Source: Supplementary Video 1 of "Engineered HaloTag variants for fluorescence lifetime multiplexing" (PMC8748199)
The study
The authors engineer variants of HaloTag7, a protein tag that binds synthetic dyes covalently, so that one rhodamine dye has a different fluorescence lifetime on each variant. They use them for live imaging of several targets in one spectral channel and to build lifetime-based sensors.

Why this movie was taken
It tests the sensor LT-Fucci(CA) in living U-2 OS cells (human osteosarcoma line) stably expressing it. Like other Fucci sensors it uses fragments of hCdt and Geminin (hGem) that are degraded at different cell cycle stages, here fused to HaloTag9 (hCdt) and HaloTag7 (hGem). Both are labelled with the dye MaP618-CA (1 µM, not washed out). Single-panel FastFLIM view: colour gives the average photon arrival time per pixel. By design, long times (orange) report HaloTag9-hCdt, expected in G1; short times (green) report HaloTag7-hGem, expected in S; in-between colours report a mixture, expected in G2 and M. One frame every 12 min for about 24 h; the clock is in minutes. Scale bar 50 µm.

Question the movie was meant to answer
How do the colours of individual nuclei behave over time, and can they be used to read cell cycle stage?

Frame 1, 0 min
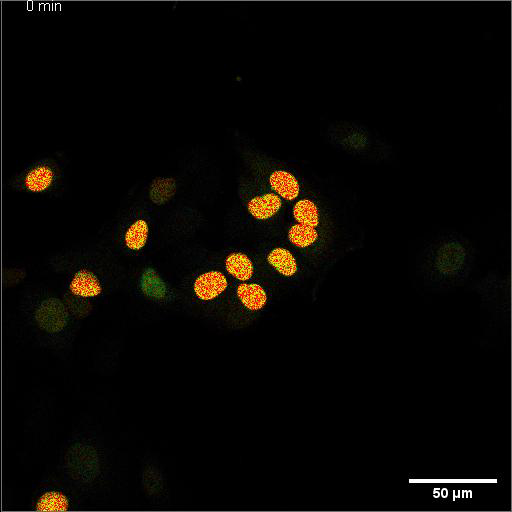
These osteosarcoma cells carry a readout of two ubiquitin ligases that take turns through the cell cycle. From other work on Fucci(CA), CRL4-Cdt2 destroys the hCdt fragment during S phase, when PCNA is on replicating DNA, and hCdt returns in G2. APC/C-Cdh1 destroys the hGem fragment from late mitosis through G1. A cell should therefore hold hCdt alone in G1, hGem alone in S, and both in G2 and M. Both tags bind the same dye, so only lifetime tells them apart; the dye left in the medium can label newly made protein throughout the day.

The population starts unsynchronised but skewed toward hCdt. About a dozen nuclei, eight of them clustered, are bright with long lifetimes, consistent with G1 cells that have accumulated HaloTag9-hCdt. Their speckle is probably photon noise in the lifetime estimate, and the slightly shorter average in a few could mean some hGem, so G2 is not excluded. One dimmer neighbour has a clearly short lifetime, as expected for an S-phase cell holding hGem. Several nuclei are faint, perhaps because they express little sensor or have recently degraded it. Signal is mainly nuclear, so no cell is obviously in mitosis. Following single nuclei will test whether lifetimes change in the predicted order.

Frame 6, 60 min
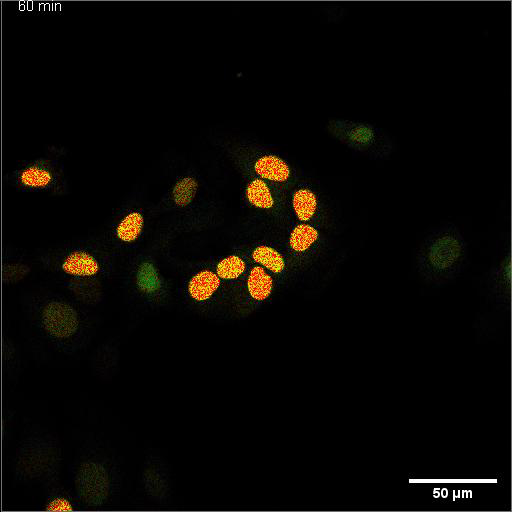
None of the roughly dozen hCdt-rich cells crosses into S phase or divides during this hour. Their nuclei stay bright with long lifetimes, so HaloTag9-hCdt is not visibly being destroyed. In other Fucci(CA) work, CRL4-Cdt2 removes hCdt quickly once replication starts, so these cells are probably still in G1, although the frames alone cannot rule out G2 with little hGem.

The short-lifetime cell beside the cluster keeps its hGem, as expected if APC/C-Cdh1 remains off and S phase continues. The faint cell above and to the right of the cluster gains nuclear short-lifetime signal gradually, mostly after 36 min. It may be accumulating HaloTag7-hGem early in S phase, but a small focus change could also brighten it.

The cells crawl meanwhile. Nuclei shift by around 10 µm and bend or elongate, as in the cluster's bean-shaped nucleus, while their lifetimes hold, so movement and shape change do not by themselves shift the readout.

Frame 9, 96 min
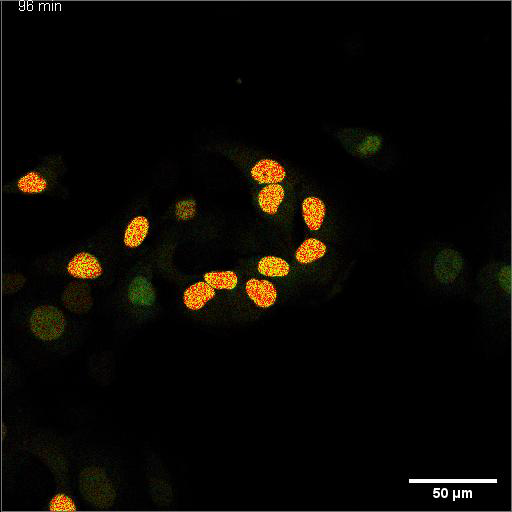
The cell cycle readout holds in the hCdt-rich cells. All of these nuclei keep long lifetimes and strong signal, so HaloTag9-hCdt is still not visibly being degraded more than 90 minutes into the recording, which fits a long G1.

One cluster nucleus narrows by 72 min, pinches into a dumbbell at 84 min, and is a single oblong again at 96 min. This is not division: its signal stays nuclear and no daughters separate. Crawling forces or a pressing neighbour probably squeezed it.

The short-lifetime cell beside the cluster keeps its hGem while its nucleus broadens and dims slightly, perhaps from flattening. On the left, a round, faint nucleus becomes brighter while its lifetime stays mixed, so both fragments may be accumulating, as expected late in the cycle; focus could still explain the brightness. The dim, intermediate-lifetime nucleus left of the cluster becomes smaller and rounder; its signal has not spread through the cell, so it shows no sign of nuclear envelope breakdown. Tilting or squeezing is more likely.

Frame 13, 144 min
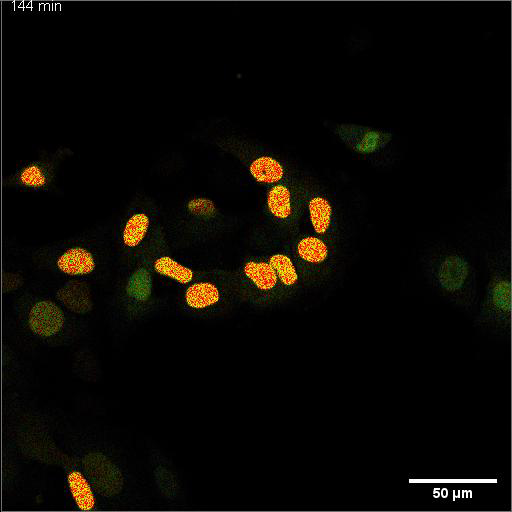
The hCdt-rich cells rearrange without advancing visibly through the cycle. All eight cluster nuclei remain single, bright and long-lived, so HaloTag9-hCdt is still present and a prolonged G1 remains the likeliest reading.

The oblong nucleus squeezed earlier slides about 25 µm past its neighbour toward the short-lifetime cell, mostly after 108 min, stretching into a rod. On the other side of the cluster, two nuclei briefly overlap at 132 min and then lie side by side. Such nuclear movement is probably pulled by actomyosin and microtubule motors as the cells crawl. The lifetimes hold throughout, so the readout follows sensor content rather than shape.

The dim intermediate-lifetime nucleus flattens back into an oval, supporting tilting or squeezing over mitotic entry. The short-lifetime cells retain hGem, consistent with APC/C-Cdh1 staying off. The round nucleus on the left brightens slightly but keeps a mixed lifetime, so it may hold both fragments; its stage is uncertain.

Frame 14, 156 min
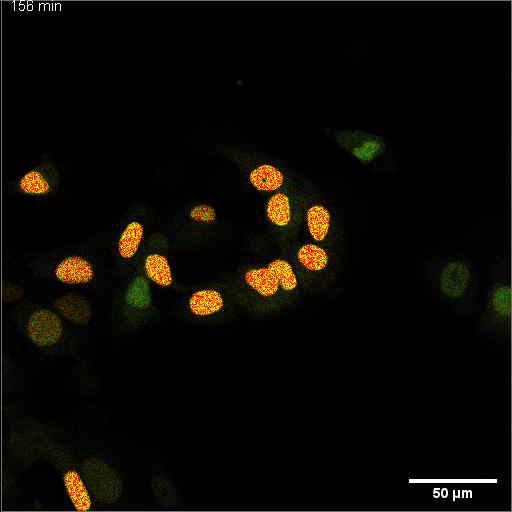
The hCdt-rich cells keep moving without changing stage. The nucleus that had stretched into a rod springs back to a compact oval and travels roughly another 10 µm toward the short-lifetime cell, beyond the few micrometres that the whole field drifts. Such quick recovery suggests that it was elastically deformed, probably squeezed through a tight spot or pulled by the cytoskeleton, and has now been released. Its lifetime stays long through both shapes, so HaloTag9-hCdt persists. Two nuclei at the cluster's lower edge press together or overlap again; with no new division or signal loss, this is contact between neighbours rather than mitosis.

The round, mixed-lifetime nucleus on the left looks slightly longer-lived. If that continues, the cell may be regaining hCdt while holding hGem, as expected on passing from S into G2, but one noisy, dim frame cannot establish it. The short-lifetime cells retain hGem; the upper one's nucleus looks more evenly filled, which a change in focal plane could explain.

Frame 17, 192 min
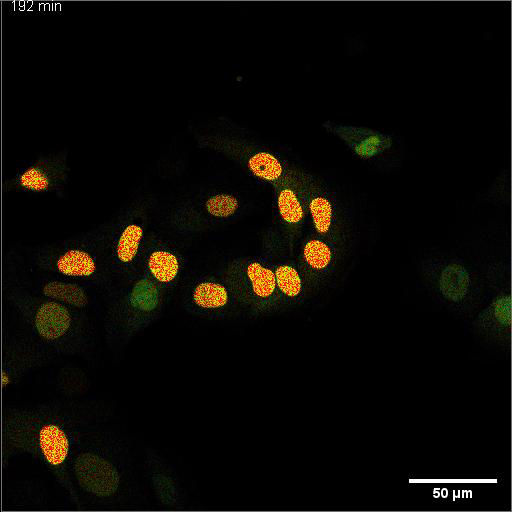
The hCdt-rich cells still show no stage change, so after more than three hours HaloTag9-hCdt is not visibly being cleared and prolonged G1 remains the best reading. The two nuclei pressed together at the cluster's lower edge come apart by 180 min, both bright and long-lived, confirming contact or overlap rather than mitosis. One then narrows at its end into a small knob, probably under local cytoskeletal force.

The rod-shaped nucleus at the lower left travels nearly 30 µm and relaxes into an oval with its lifetime unchanged, again separating deformation from the sensor's readout. The dim nucleus inside the ring of cells broadens as it moves, probably flattening or tilting into the focal plane.

The round, mixed-lifetime nucleus on the left has roughly doubled its signal since the start, while its lifetime has settled slightly longer than at 0 min. Both fragments accumulating together favours G2, without proving it. The short-lifetime cells keep hGem, consistent with APC/C-Cdh1 still being off.

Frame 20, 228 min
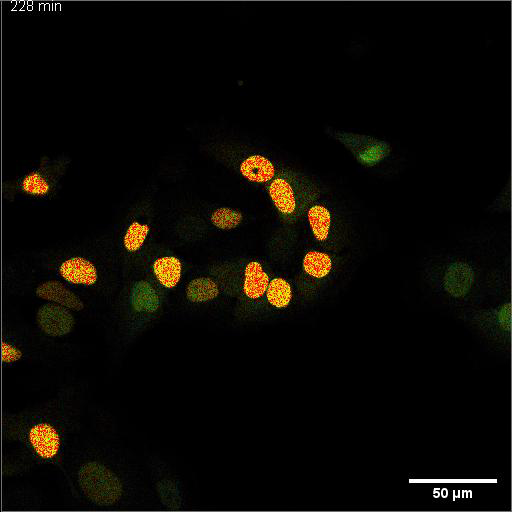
One hCdt-rich cell now appears to enter S phase. At the cluster's lower left, its nuclear signal falls steadily from 192 to 228 min and shifts toward shorter lifetime, while its outline stays similar and neighbours stay bright. Selective loss in one cell argues against bleaching or field-wide defocus and fits CRL4-Cdt2 destroying HaloTag9-hCdt once PCNA is loaded at replicating DNA. The lifetime is still mixed, presumably because remaining hCdt overlaps with hGem; falling hCdt would expose hGem even without a rise.

The round, mixed-lifetime cell on the left probably enters mitosis. At 216 min its nuclear border has gone and sensor fills an elongated cell body; by 228 min the signal is gathered into a single compact, round body. Nuclear envelope breakdown followed by rounding would produce this order, and it fits the rising mixed signal beforehand; chromosomes are not labelled and no daughters are visible yet.

In the cluster, the cell below the nucleus with a dark hole begins to show sensor in its cytoplasm while its nucleus stays bright, perhaps an early loss of nuclear retention. The other hCdt-rich cells show no stage change.

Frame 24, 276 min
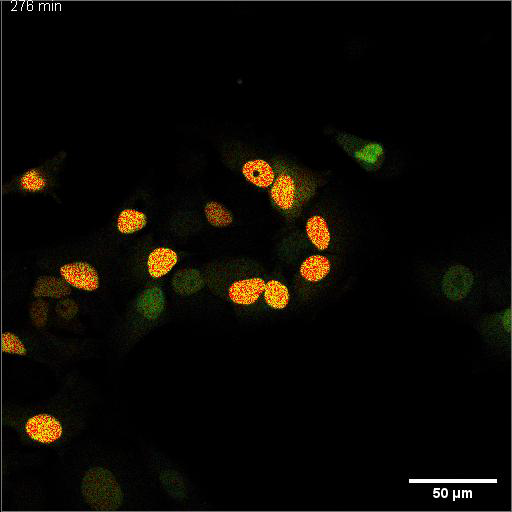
One cell on the left divides, the first division here. The round body seen at 228 min, nearly 20 µm across and filled with sensor throughout, flattens by 252 min, is irregular and splitting at 264 min, and holds two small nuclei at 276 min. The mixed lifetime beforehand thus fits G2/M. It lengthens between 252 and 276 min, as expected if APC/C destroys hGem at mitotic exit and leaves hCdt for early G1.

The cell at the cluster's lower left keeps dimming and reaches a mostly short lifetime by 264–276 min, strengthening the case for S-phase entry with hCdt loss over roughly an hour. The dim nucleus inside the ring stays long-lived, so it is not following. The upper short-lifetime cell's nucleus brightens, probably accumulating hGem.

The cell at the top of the cluster leaks further: sensor in its cytoplasm reaches about a quarter of the nuclear level by 276 min, against about a tenth in the first two hours, while the nucleus stays sharply bounded. Other hCdt-rich cells are unchanged.

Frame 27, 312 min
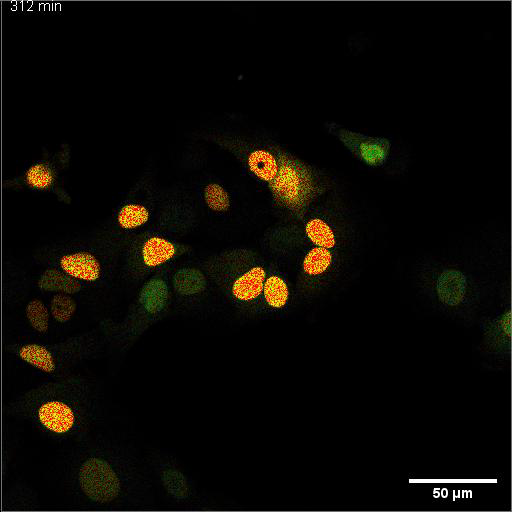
One cell at the top of the cluster now loses the separation between nucleus and cytoplasm. Sensor had been building up in its cytoplasm for about two hours; the nucleus is still bounded at 300 min, but by 312 min the border is blurred, the nuclear region dims and fairly long-lived sensor fills the cell body. A slow leak that then gives way points to failing nuclear retention, probably nuclear envelope rupture, rather than mitosis; the cell stays spread and does not round up. In other cells, cytoskeletal compression can rupture the envelope in interphase (PMC8657813). The cause here is not visible.

On the left, the two daughters' nuclei enlarge and move apart while staying dim and long-lived, as expected for early G1 with hGem gone and nuclear import restored. The dim nucleus beside them shifts toward shorter lifetime, perhaps losing hCdt on entering S phase. The cell at the cluster's lower left becomes more clearly short-lived, strengthening its S-phase assignment.

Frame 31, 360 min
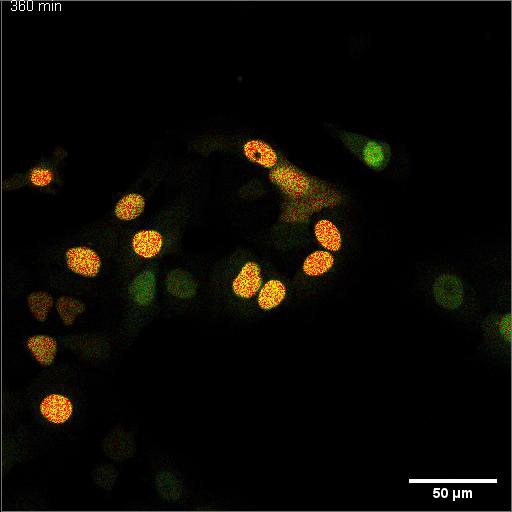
The dim cell inside the ring now appears to enter S phase: its nucleus fades from 324 min, shifts from long toward shorter lifetime, and is barely visible by 360 min, while neighbours stay bright. That fits CRL4-Cdt2 clearing HaloTag9-hCdt in under an hour, with little hGem yet made, although the nucleus leaving focus could contribute to the dimming. A second, fainter nucleus in the ring is short-lived already and is a different cell.

At the bottom, a large, faint, mixed-lifetime nucleus becomes broader and fainter at 336 min, contracts by 348 min, and is replaced by two small bodies at 360 min. This is probably a second division, and the mixed lifetime beforehand fits G2.

The cell at the top of the cluster stays spread, forms no daughters, and has a more clearly bounded single nucleus by 348–360 min, with much sensor still in the cytoplasm. This supports nuclear envelope rupture with partial repair over mitosis. The two earlier daughters keep long lifetimes, consistent with G1.

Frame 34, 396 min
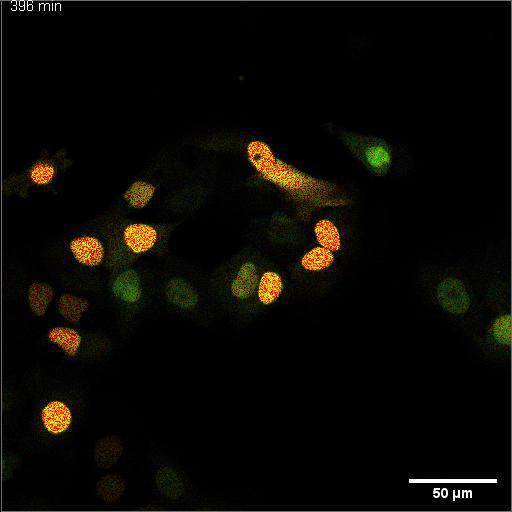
Two more hCdt-rich cells now appear to enter S phase. In the left-hand cell of the pair at the cluster's lower edge, the nucleus dims and shifts toward shorter lifetime, mostly after 372 min, while its partner stays bright and long-lived. A cell left of the cluster begins the same change by 384 min. Loss within about half an hour, cell by cell, fits CRL4-Cdt2 clearing HaloTag9-hCdt as replication starts. Both lifetimes are still mixed, probably because leftover hCdt overlaps with hGem.

At the bottom, the two small bodies become separate, rounded nuclei and turn longer-lived by 384–396 min. This supports division, with APC/C probably removing hGem while hCdt remains as the daughters enter G1.

The cell at the top of the cluster remains undivided, but its nucleus is now elongated and hard to separate from sensor-filled cytoplasm. Retention has not clearly recovered, so the rupture-and-repair reading stays tentative.

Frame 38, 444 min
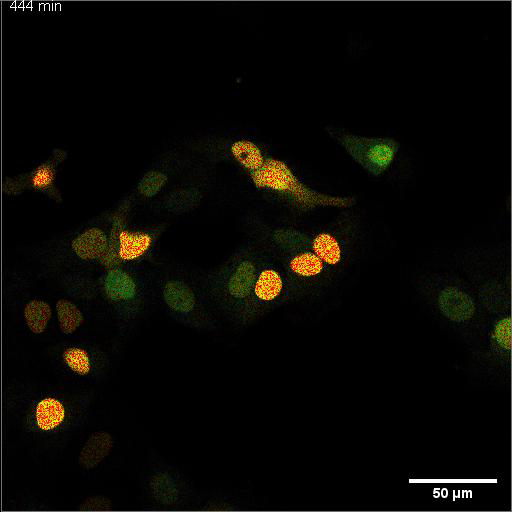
Another hCdt-rich cell appears to enter S phase. This cell, on the left beside the nucleus that becomes notched, is bright and long-lived at 396 min, then dims steadily to a weak, mixed lifetime by 444 min. Its bright neighbour keeps a bright nucleus, which argues against bleaching and fits CRL4-Cdt2 clearing HaloTag9-hCdt. The two cells that began this change earlier are now dim and mostly short-lived, supporting their S-phase assignment. Inside the ring, a second faint nucleus, separate from the one that lost hCdt by 360 min, stays short-lived.

The bright, notched neighbour starts to leak: from about 408 min sensor appears in its cytoplasm and in a thin process, while its nucleus remains distinct.

At the top of the cluster, the nucleus with a dark hole, perhaps a nucleolus, dims and looks slightly shorter-lived at 444 min; this may be early hCdt loss. The sensor-filled cell beside it gathers into a compact bright region with a thin tail. Nuclear retention may be recovering, or the cell may be contracting; no daughters form.

Both daughter pairs stay long-lived, consistent with continuing G1.

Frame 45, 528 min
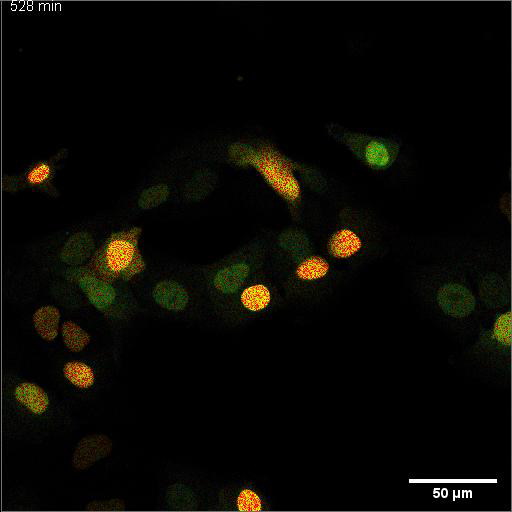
Two more hCdt-rich cells appear to enter S phase. At the top of the cluster, the nucleus with the dark hole loses about half of its signal between 444 and 468 min and more afterwards, becoming weak and mixed. This turns the earlier hint into a likely S-phase entry, with CRL4-Cdt2 clearing HaloTag9-hCdt within about half an hour; light from the sensor-filled cell touching it may keep the lifetime from looking shorter. The bright cell at the lower left starts later: its nucleus dims and shifts to a mixed lifetime, mostly after 504 min, while nearby hCdt-rich nuclei hold.

Cells that began this switch earlier now have clearly short lifetimes. The one beside the bright nucleus at the cluster's lower edge also brightens slightly, probably accumulating hGem.

The formerly notched cell leaks further. Its nucleus rounds up, and sensor fills the cytoplasm visibly from about 480 min, rising to roughly a quarter of the nuclear level by 528 min. The nuclear border remains, so mitosis is not shown; nuclear retention is weakening. The sensor-filled cell at the top elongates without dividing. Both daughter pairs remain long-lived, consistent with G1.

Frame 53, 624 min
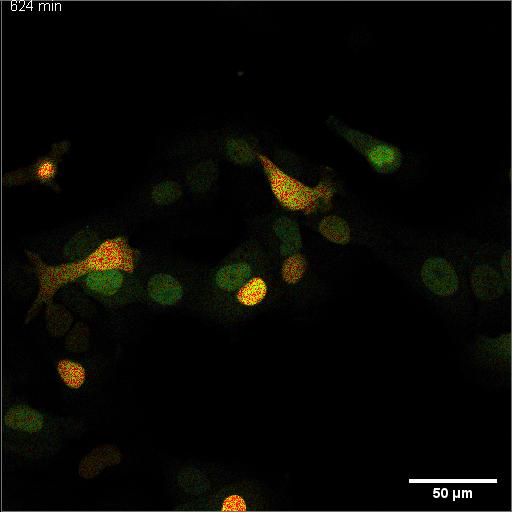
Two more hCdt-rich cells on the cluster's right side appear to enter S phase, one after the other. The outermost nucleus dims from about 576 min and has a weak, mixed lifetime by 624 min. Its neighbour holds until 588 min, then loses much of its signal but is still fairly long-lived, as expected if CRL4-Cdt2 has only begun clearing HaloTag9-hCdt. The bright nucleus beside them barely changes, arguing against bleaching. The lower-left cell completes its switch to a mostly short lifetime.

The older daughter pair probably leaves G1 together. Both nuclei fall to about a third of their signal between 600 and 624 min and shorten somewhat in lifetime, nearly six hours after their division, as sisters sharing one G1 clock might do.

The formerly notched cell now resembles the sensor-filled cell at the top. Its nuclear border fades by 612–624 min, and long-lived sensor fills a stretched body with a forked process. Neither cell rounds up or divides, so nuclear leakage during migration or stress is likelier than mitosis, though its cause is unknown.

In the far-left cell, the nucleus shrinks to a small, bright spot, perhaps from contraction or condensation.

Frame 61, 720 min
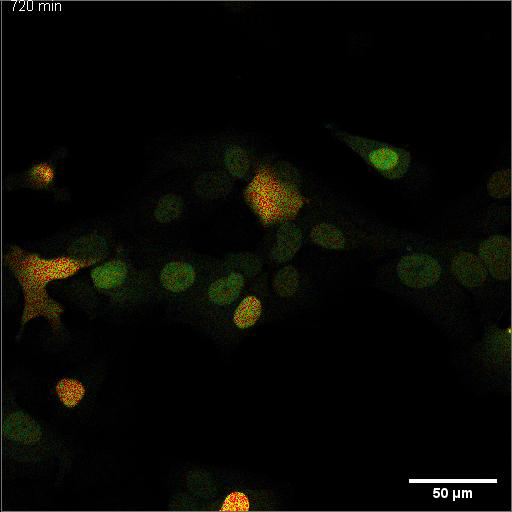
The last bright hCdt-rich nucleus at the cluster's lower edge, the reference against bleaching until now, probably begins S phase. It stays strong until about 684 min, then dims and shifts toward mixed lifetime, as expected if CRL4-Cdt2 has started clearing HaloTag9-hCdt. The two right-side cells fade further to a weaker, shorter lifetime, supporting their S-phase entry.

The older daughters fade to faint outlines by 660 min, and the later daughter at the bottom also loses most of its signal between 624 and 648 min, a little under five hours after its division. The bright nucleus between them and the short-lived nucleus nearby persist, so a general loss of focus or bleaching is unlikely; S-phase entry with little hGem yet made is the better reading. No short-lived signal has replaced the lost hCdt so far.

The short-lifetime nuclei, including the upper cell's and those in the lower row, keep their short lifetimes, with no sign of hCdt returning.

The two sensor-filled cells remain undivided: the upper contracts into a compact polygon, and the other crawls left, retracting its trailing end.

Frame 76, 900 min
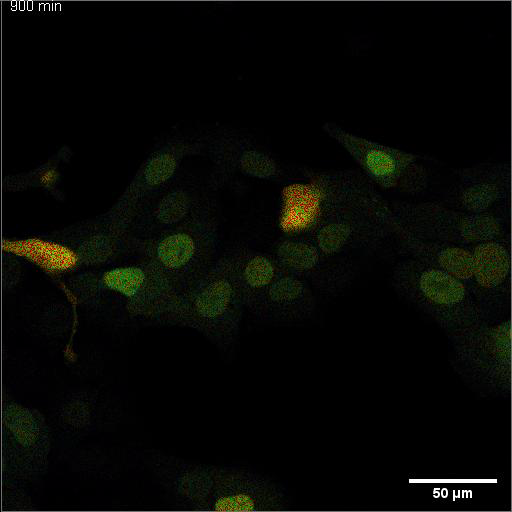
The remaining compact hCdt-rich nuclei now leave their long-lived state one by one, consistent with S-phase entry. The nucleus at the cluster's lower edge is weak and mixed by 768 min and mostly short-lived by about 816 min. The lower-left nucleus stays bright until about 816 min, then loses most of its signal within about 40 min and shortens; the bottom nucleus dims more slowly to a mixed lifetime by 900 min. This staggering fits CRL4-Cdt2 clearing HaloTag9-hCdt on each cell's own schedule.

The faint, short-lived cell inside the ring probably enters mitosis. Its nucleus is intact at 864 min, gives way to a broad diffuse body about 30 µm across at 876 min, and is a smaller round body at 888 min; daughters are too faint to see yet.

Two short-lived nuclei left of the lower-edge cell brighten somewhat, probably accumulating hGem. Two adjacent nuclei at the far right remain short to mixed, so G2 is possible there.

The two sensor-filled cells stay bright and long-lived. The upper contracts further, while the left one becomes a spindle trailing a thinning thread, probably a poorly detaching rear. The shrunken far-left nucleus fades slowly, with some shortening; gradual hCdt loss or stress could explain it.

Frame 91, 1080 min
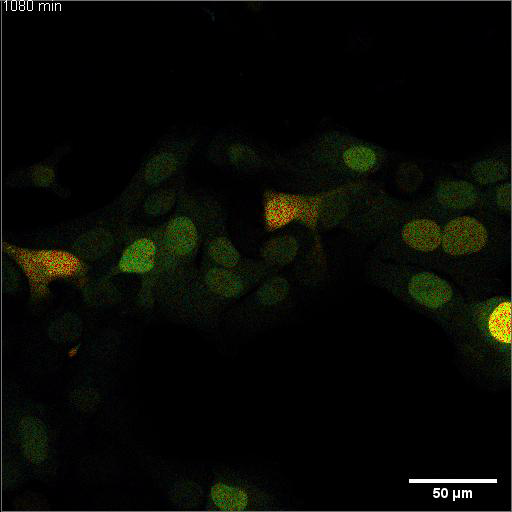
Two neighbouring cells on the far right are probably moving from S phase into G2. Their mixed-lifetime nuclei brighten steadily and shift toward longer lifetime, mostly after 936 min, while the nucleus just below stays short-lived. A rise in signal together with lengthening fits HaloTag9-hCdt accumulating alongside hGem once CRL4-Cdt2 stops degrading it, and strengthens the earlier G2 suggestion. New G1 hCdt would require a division first, and none is visible there. A much fainter nucleus beside the upper short-lived cell also has a mixed lifetime and stays intact.

In the ring, where a faint cell lost its nuclear border at 876 min, two very dim nuclei with some long-lived signal are visible by 972–1044 min; they are probably its daughters in G1.

At the right edge, another cell brings a very bright, mixed-lifetime nucleus into view, also consistent with G2. Its cytoplasm is shorter-lived, perhaps because hGem is less strictly nuclear than hCdt. The bottom cell continues toward short lifetime, supporting its S-phase entry.

The two sensor-filled cells keep long lifetimes without dividing. The upper re-extends processes after its contraction, so it is still motile. The left one spreads as its trailing thread disappears, leaving a small remnant, which supports a poorly detaching rear.

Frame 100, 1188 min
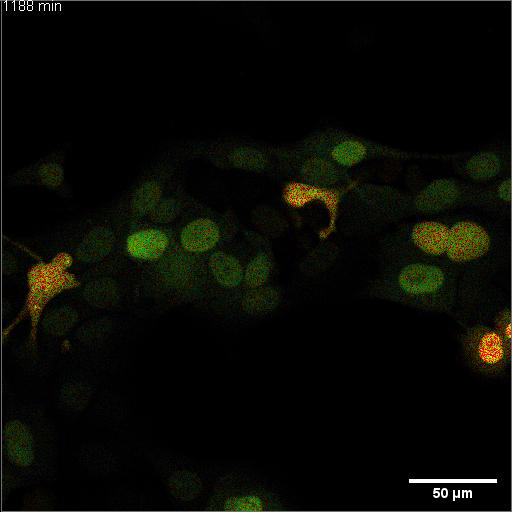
Three cells pass through or into mitosis here, the clearest G2-to-G1 passages so far. The bright cell at the right edge keeps an intact, mixed-lifetime nucleus through 1128 min, rounds up by 1140 min with its cytoplasm no longer distinct, slips partly out of view, and is splitting in two by 1176 min. At 1188 min one compact nucleus and part of another are strongly long-lived. The lifetime lengthens over about 24 min, from 1164 to 1188 min, which fits APC/C destroying HaloTag7-hGem at mitotic exit while import concentrates surviving HaloTag9-hCdt.

The faint mixed nucleus beside the upper short-lived cell does the same: its border is gone by 1092 min, a diffuse body nearly 30 µm across remains for about half an hour, and two dim, long-lived nuclei lie side by side by 1152–1164 min. Beneath the upper sensor-filled cell, a short-lived nucleus loses its border at 1140 min, rounds up at 1152 min, and leaves small faint bodies by 1188 min, probably another division.

The two touching mixed nuclei brighten and lengthen together, supporting G2; one binucleate cell is possible. The nucleus below stays short-lived, consistent with S phase.

Neither sensor-filled cell divides. The upper narrows into a hook; the left pulls in around thin processes.

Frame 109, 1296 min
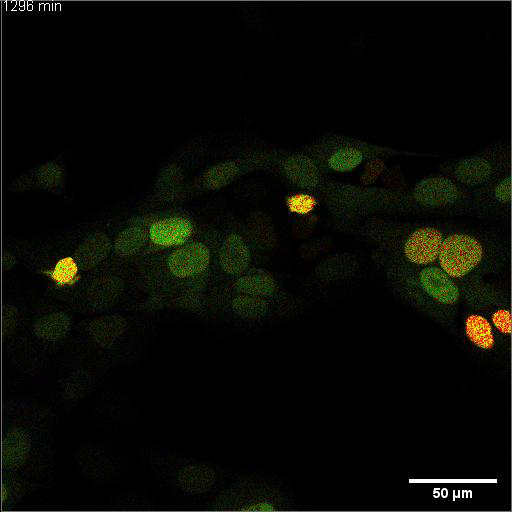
The two sensor-filled cells collapse, probably dying rather than dividing. The upper one draws in its processes, becomes a short rod by 1272 min and is a ragged, compact body about 15 µm wide at 1296 min. The left one keeps its branched form until at least 1272 min, then rounds up within 24 min. Contraction concentrates the sensor, which explains the brightening. With hours of poor nuclear retention beforehand, apoptosis is likelier than mitotic rounding, but neither fragmentation nor daughters appear. Both lifetimes shorten, perhaps from a changed dye environment, so these colours should not be read as G2/M.

At the right edge, two separate nuclei are sharply bounded by 1200 min and the cytoplasmic signal clears. They stay strongly long-lived, confirming the division and fitting early G1 with HaloTag9-hCdt imported. Below the upper sensor-filled cell, the small faint bodies become two dim, clearly long-lived nuclei from about 1200 min, so that short-lived cell divided too. The pair beside the upper short-lived cell also remains long-lived. The touching mixed pair remains undivided, consistent with continuing G2, and the cell below keeps its hGem.

